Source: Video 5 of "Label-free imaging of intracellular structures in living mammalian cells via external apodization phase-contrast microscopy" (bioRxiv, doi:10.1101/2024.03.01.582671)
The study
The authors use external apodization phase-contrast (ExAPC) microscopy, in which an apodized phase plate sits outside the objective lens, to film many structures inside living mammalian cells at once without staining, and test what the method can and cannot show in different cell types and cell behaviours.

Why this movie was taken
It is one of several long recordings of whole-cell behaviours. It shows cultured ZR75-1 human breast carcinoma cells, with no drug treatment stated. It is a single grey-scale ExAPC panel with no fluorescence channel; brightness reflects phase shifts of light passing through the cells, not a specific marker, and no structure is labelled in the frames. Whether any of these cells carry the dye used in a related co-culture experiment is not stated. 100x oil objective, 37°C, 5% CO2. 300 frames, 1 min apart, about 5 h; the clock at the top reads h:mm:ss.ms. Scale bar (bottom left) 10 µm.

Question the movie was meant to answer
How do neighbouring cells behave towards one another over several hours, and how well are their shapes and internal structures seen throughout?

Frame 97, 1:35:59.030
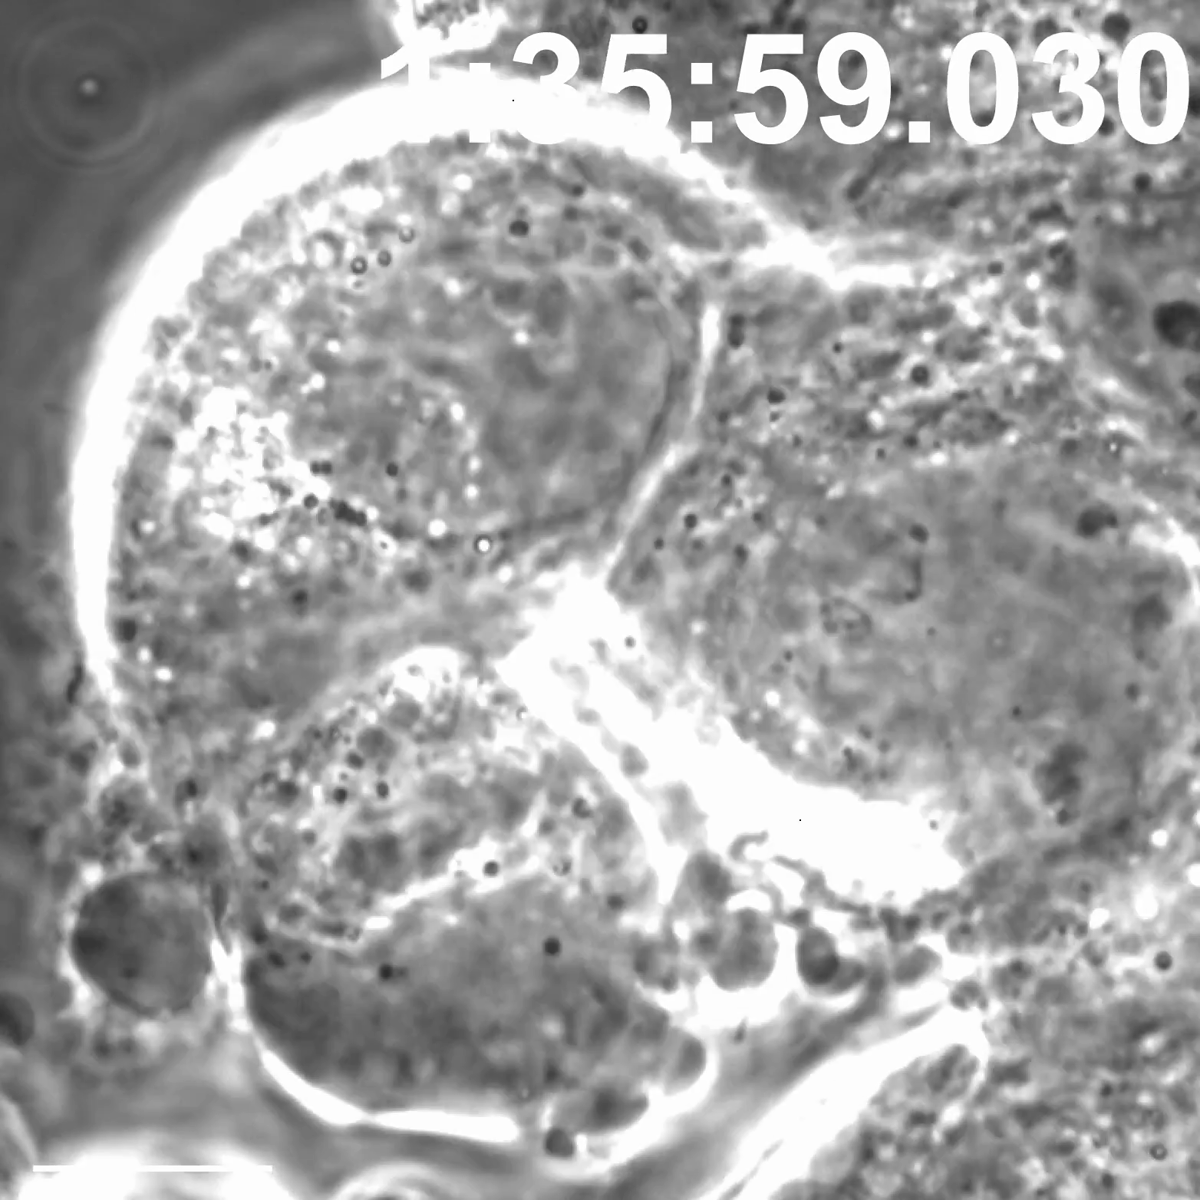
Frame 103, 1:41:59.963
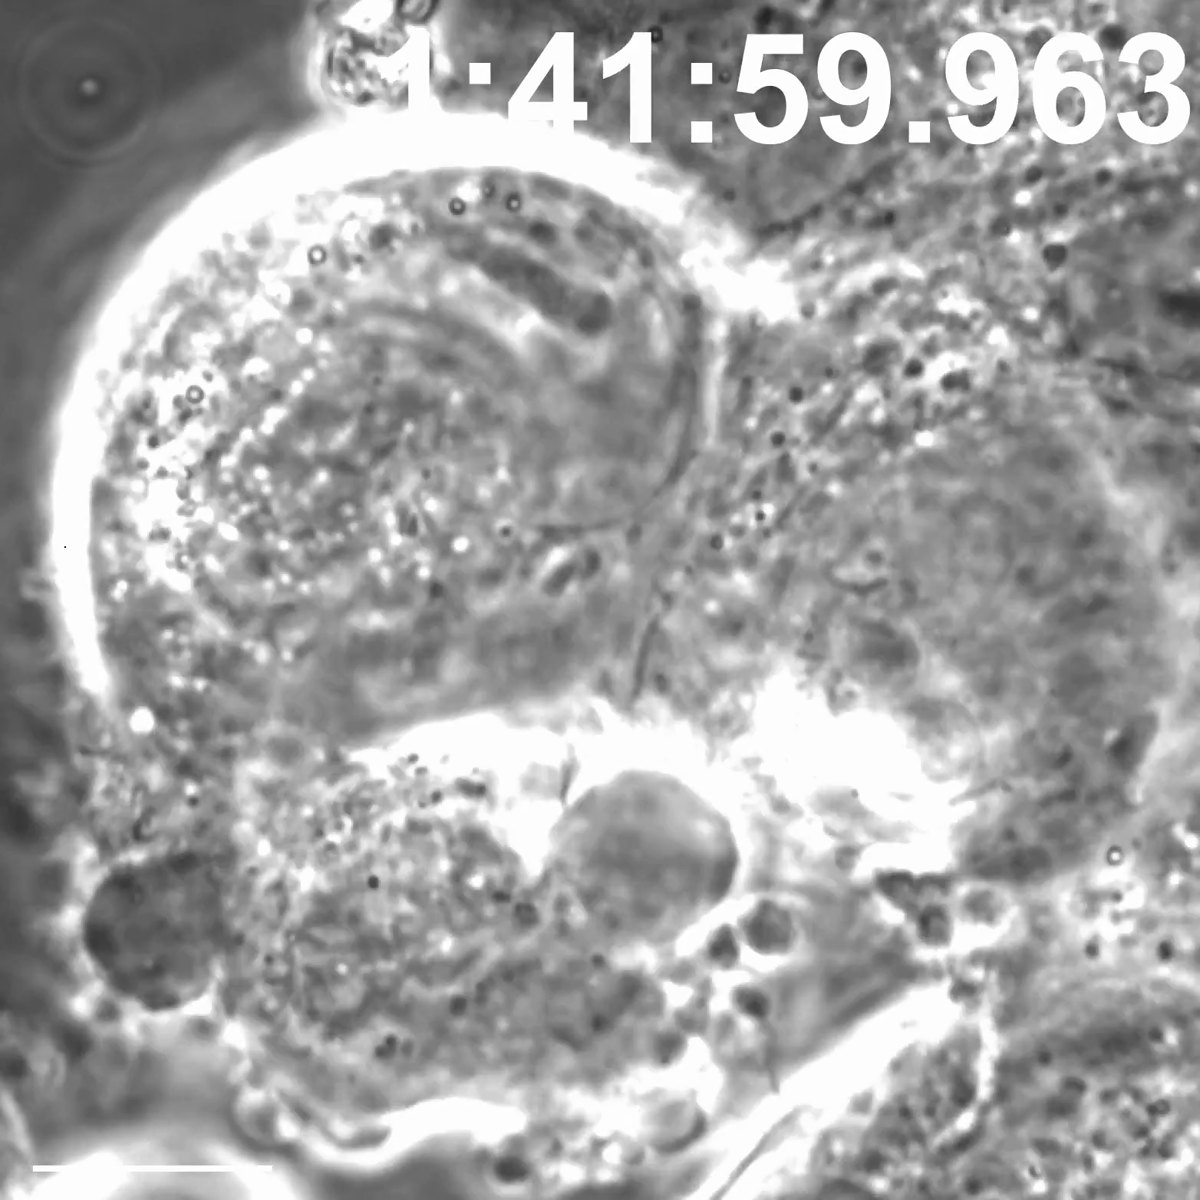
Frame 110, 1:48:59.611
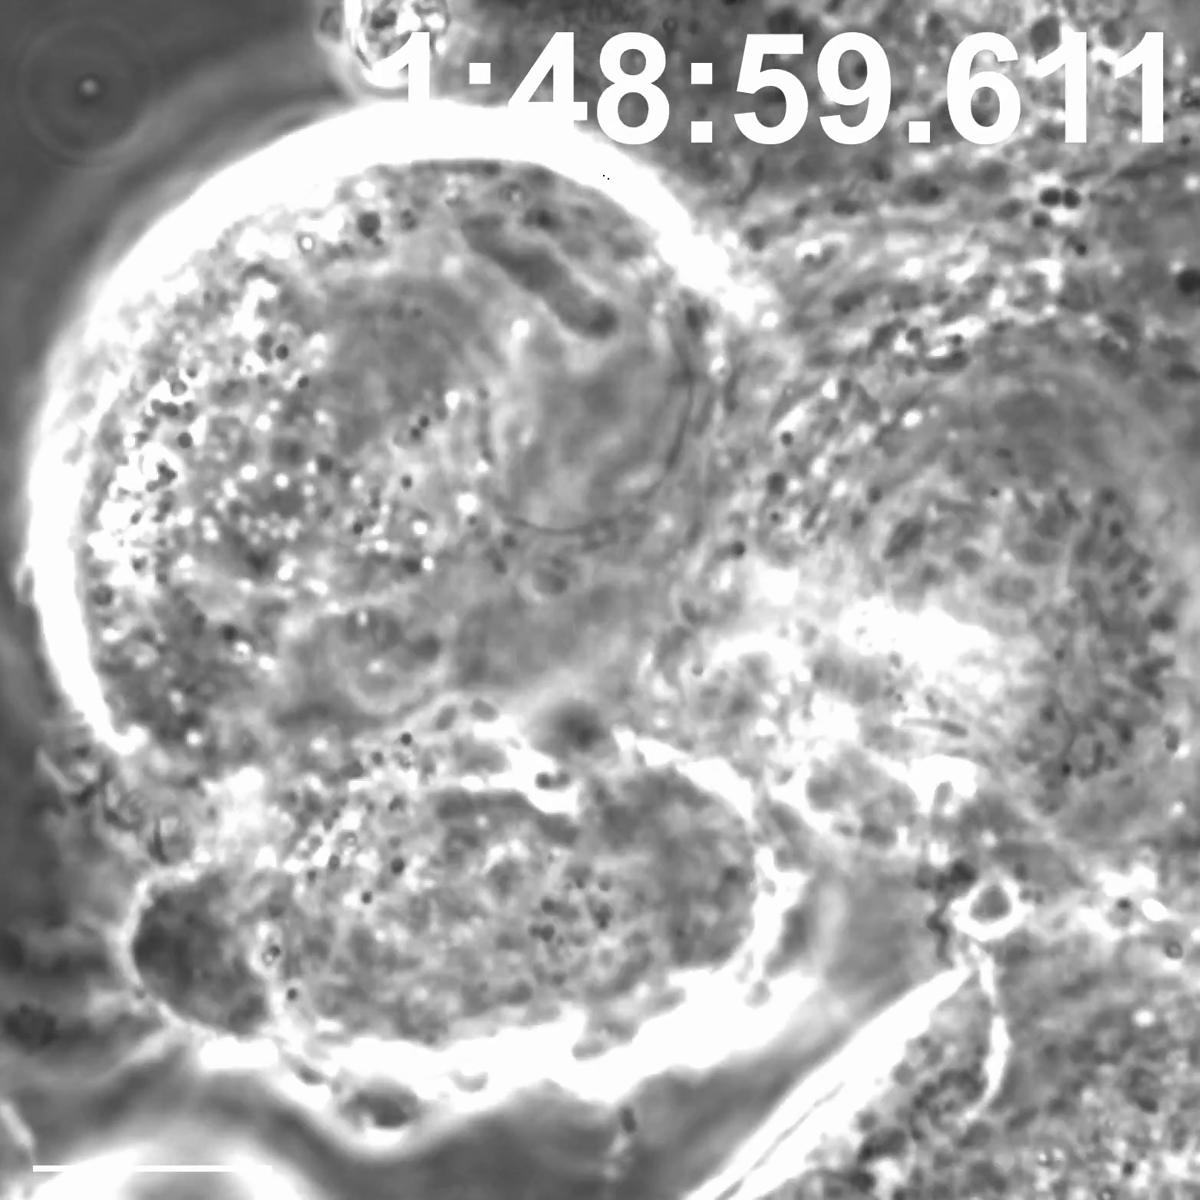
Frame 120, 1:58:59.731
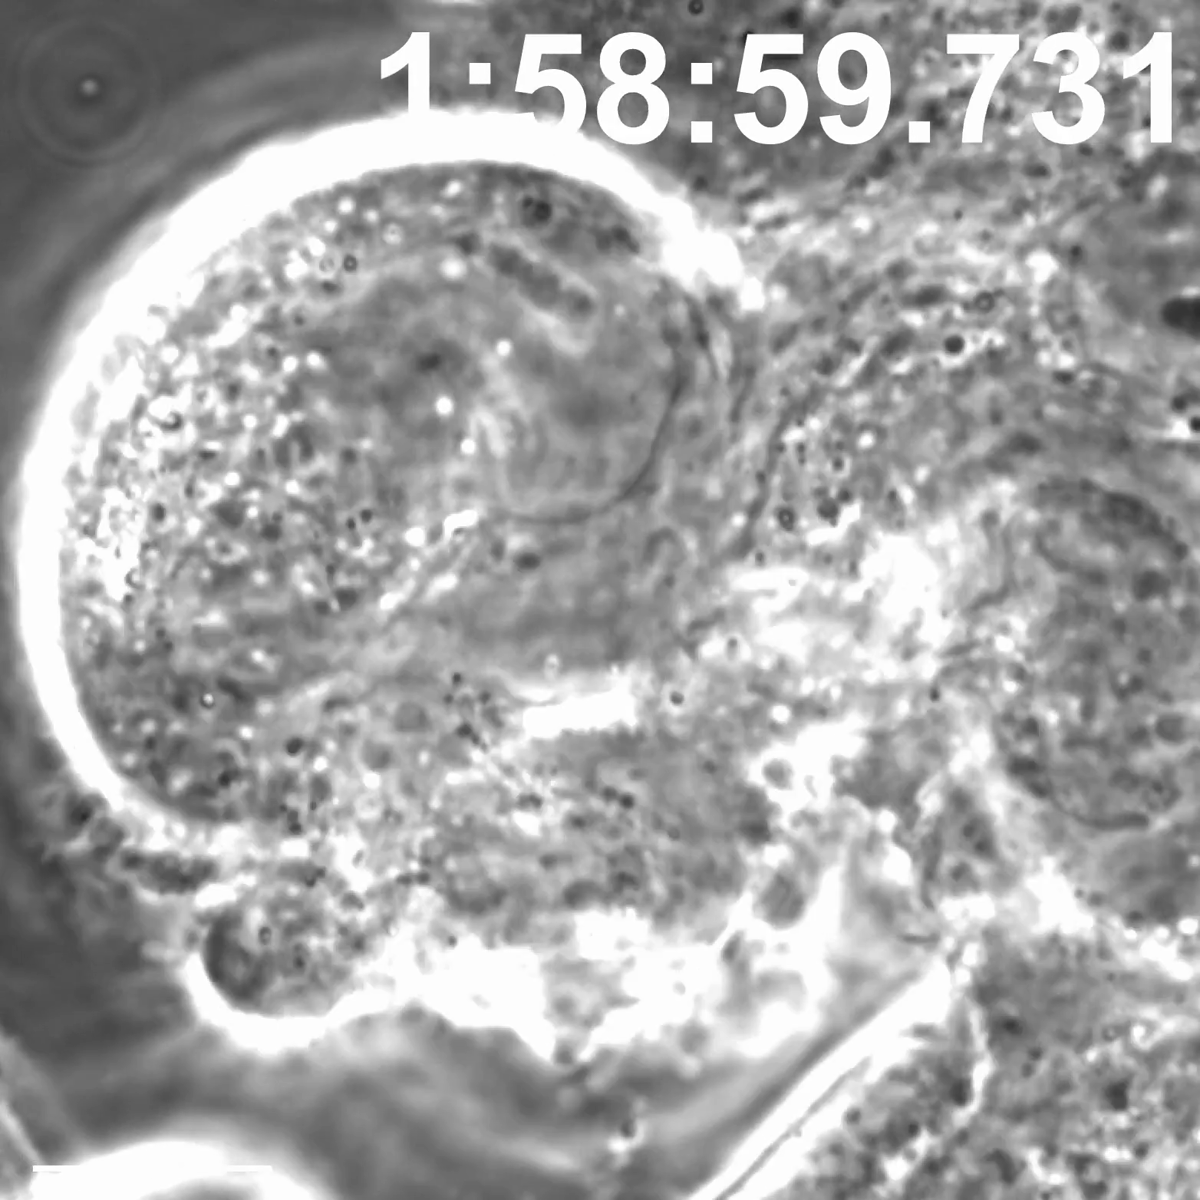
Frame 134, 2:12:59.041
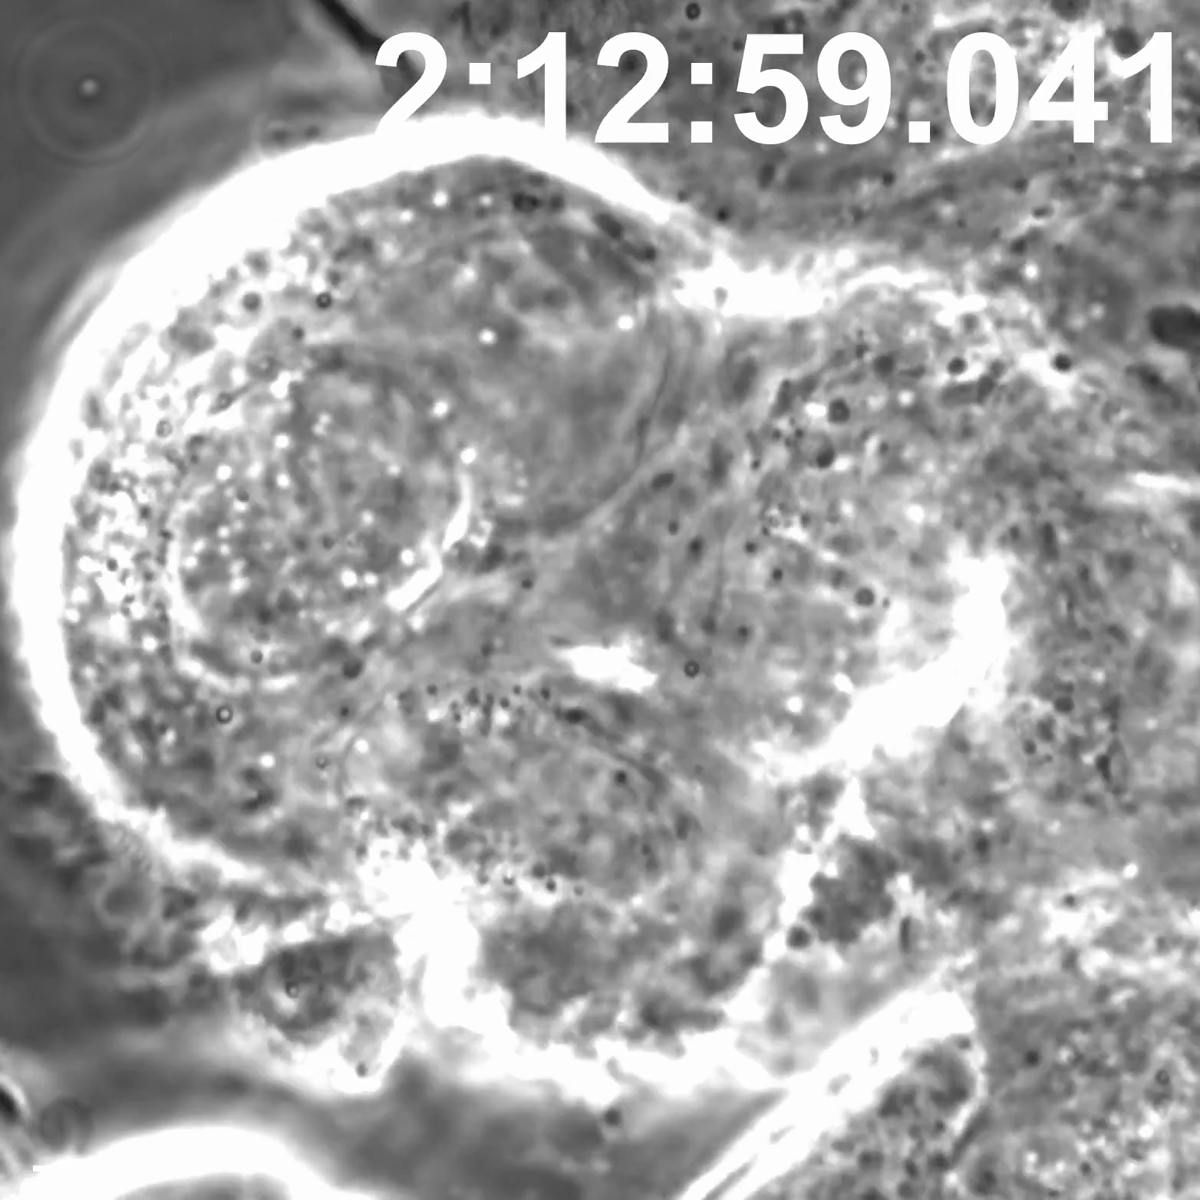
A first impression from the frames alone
The enclosed body emerges within the host's own vesicle-rich region, with no visible donor cell. Seen: from 1:42 the zone carries bright vesicles like those the upper cell held from 0:00. Its border then appears piecemeal, with an arc by 2:08 and a nearly complete ring by 2:25 to 2:33, and no cell is seen entering. In the minutes before, the upper cell spreads over space the central cell had occupied. Inferred alternatives: a guest already inside but out of focus, part of the central cell left behind when it was squeezed out, or a lobe of the upper cell folded into itself. Only the first is ordinary entosis. A retained fragment or self-enclosure would be unusual, and the body shows no clear nucleus at any point.

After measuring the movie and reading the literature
Enclosed body appears as its neighbour is expelled
In one event in one movie, a round body becomes visible inside a breast cancer cell without anything being seen to enter, just as a half-engulfed neighbour (possibly dividing) is pushed out; it is probably a swallowed cell coming into focus, but this recording cannot show where it came from.

This is one event in one movie. The tests that would settle it (a DNA stain, a donor label, a z-stack from time zero) are absent, so the origin of the body stays open.

What is seen: between about 1:36 and 2:34 a ring roughly 10-13 µm across becomes visible in the granule-rich zone of the upper ZR75-1 cell, and no cell is seen crossing into it. The first reader was right about that. The border is probably older than described. Arcs appear in the zone at f97-106, scoring 0.74-0.82 against 0.62-0.68 in a neighbouring cell, while the host nucleus turns from oval to crescent.

The evidence is not all one way. The arc score drops near the null at f112 and f148, the lower half is not consistently above it until later, and the early arc centre lies 3-5 µm from the later ring. A small field-wide disturbance at f94-96 coincides with the first arcs. Tracking shows no mixing: none of the outside patches lay among the inside ones at five times, with 26 of 48 inside tracks still reliable at f112 but only 8 of 48 at f97. Host material enclosed where it stood would give the same result.

Later the body withdraws within a fluid-filled vacuole and refills it, with its own granule cluster. That favours a live guest cell, at about 75%.

Two origins are almost equally likely. The central cell's nucleus fades by eye at about f14-30, the cell rounds in a cup of the upper cell, and about an hour later it blebs and is displaced just as the arcs appear. That suggests mitosis, with a daughter left behind. But no furrow, separating chromosomes or bridge was found, although pinching is obvious in the paper's iPSC movie, and the automatic nucleolus measure rebounds. Alternatively a guest was already present above the focal plane: Figure 3C shows the same hazy zone 3 h 20 min before the video starts. A fragment without a nucleus, or a folded host lobe, is less likely but not excluded.

The authors label the sequence simply entosis; their panels show the arcs and ring without comment. Durgan and colleagues (PMC5505699) already showed daughters entering neighbours around mitosis in adherent MCF7 cells, with DNA labels. At most this adds one unlabelled ZR75-1 example.

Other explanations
1. Guest enclosed before the movie, above the focal plane (about 37%, not separable from the favourite). FOR: single plane; upper zone hazy bright from f1 (about 194-234) and about 170 after f104; similar haze in Figure 3C at 0:00, 3 h 20 min before the video; field-wide disturbance at f94-96. AGAINST: no consistent arc before f97; host nucleus oval until then. Haze can be ordinary halo.
2. Fragment of the central cell left behind (about 13%). FOR: strong blebbing and expulsion at the right time; no nucleus seen. AGAINST: cell-like size and granule cluster, motile for about 3 h; overlying granules could hide a nucleus.
3. Host lobe folded into itself (about 8%). FOR: granules look like the host's; the tracking result is equally expected if host material is enclosed in place. AGAINST: arcs precede the ring; vacuole gap and independent movement later.
4. Optical artefact (about 4%). AGAINST: body and vacuole persist to f300.

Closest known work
PMC5505699 (Durgan 2017, opened) is the nearest: mitosis-driven entosis in adherent cells, one or both daughters entering a host during or shortly after division, without drug in MCF7 and HCT116; MCF7 Video 7 is 'a daughter of cell 1 is engulfed by cell 2'. Same: adherent breast cancer line, rounded neighbour, engulfment timed to it. Differs: their DNA and membrane labels prove mitosis and donor; here neither is proven. Left as new, if the reading is right: one unlabelled example in ZR75-1, a line not named in the passages read. Not opened, abstracts only: PMC7563411 and PMC10907354 (crescent host nucleus, large vacuole). PMC8885815 (transient entrapment, title and opening only).

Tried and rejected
Unrestricted circle fitting: confounded by the host nucleus and cell edge. Flow fields: too noisy at f92-98 to show an entry path. Automatic nucleolus contrast: rebounds after f36, not usable as proof of nuclear loss. Dark rod by the host nucleus, f95-132, about 6 x 2 µm: considered as telophase chromatin, no partner plate found, left unassigned. Search for a nucleus in the body at f242-300: smooth patches at f258-262, no convincing envelope. iPSC division movie: pinching into two is easy to see there, and was not seen in the central cell here.

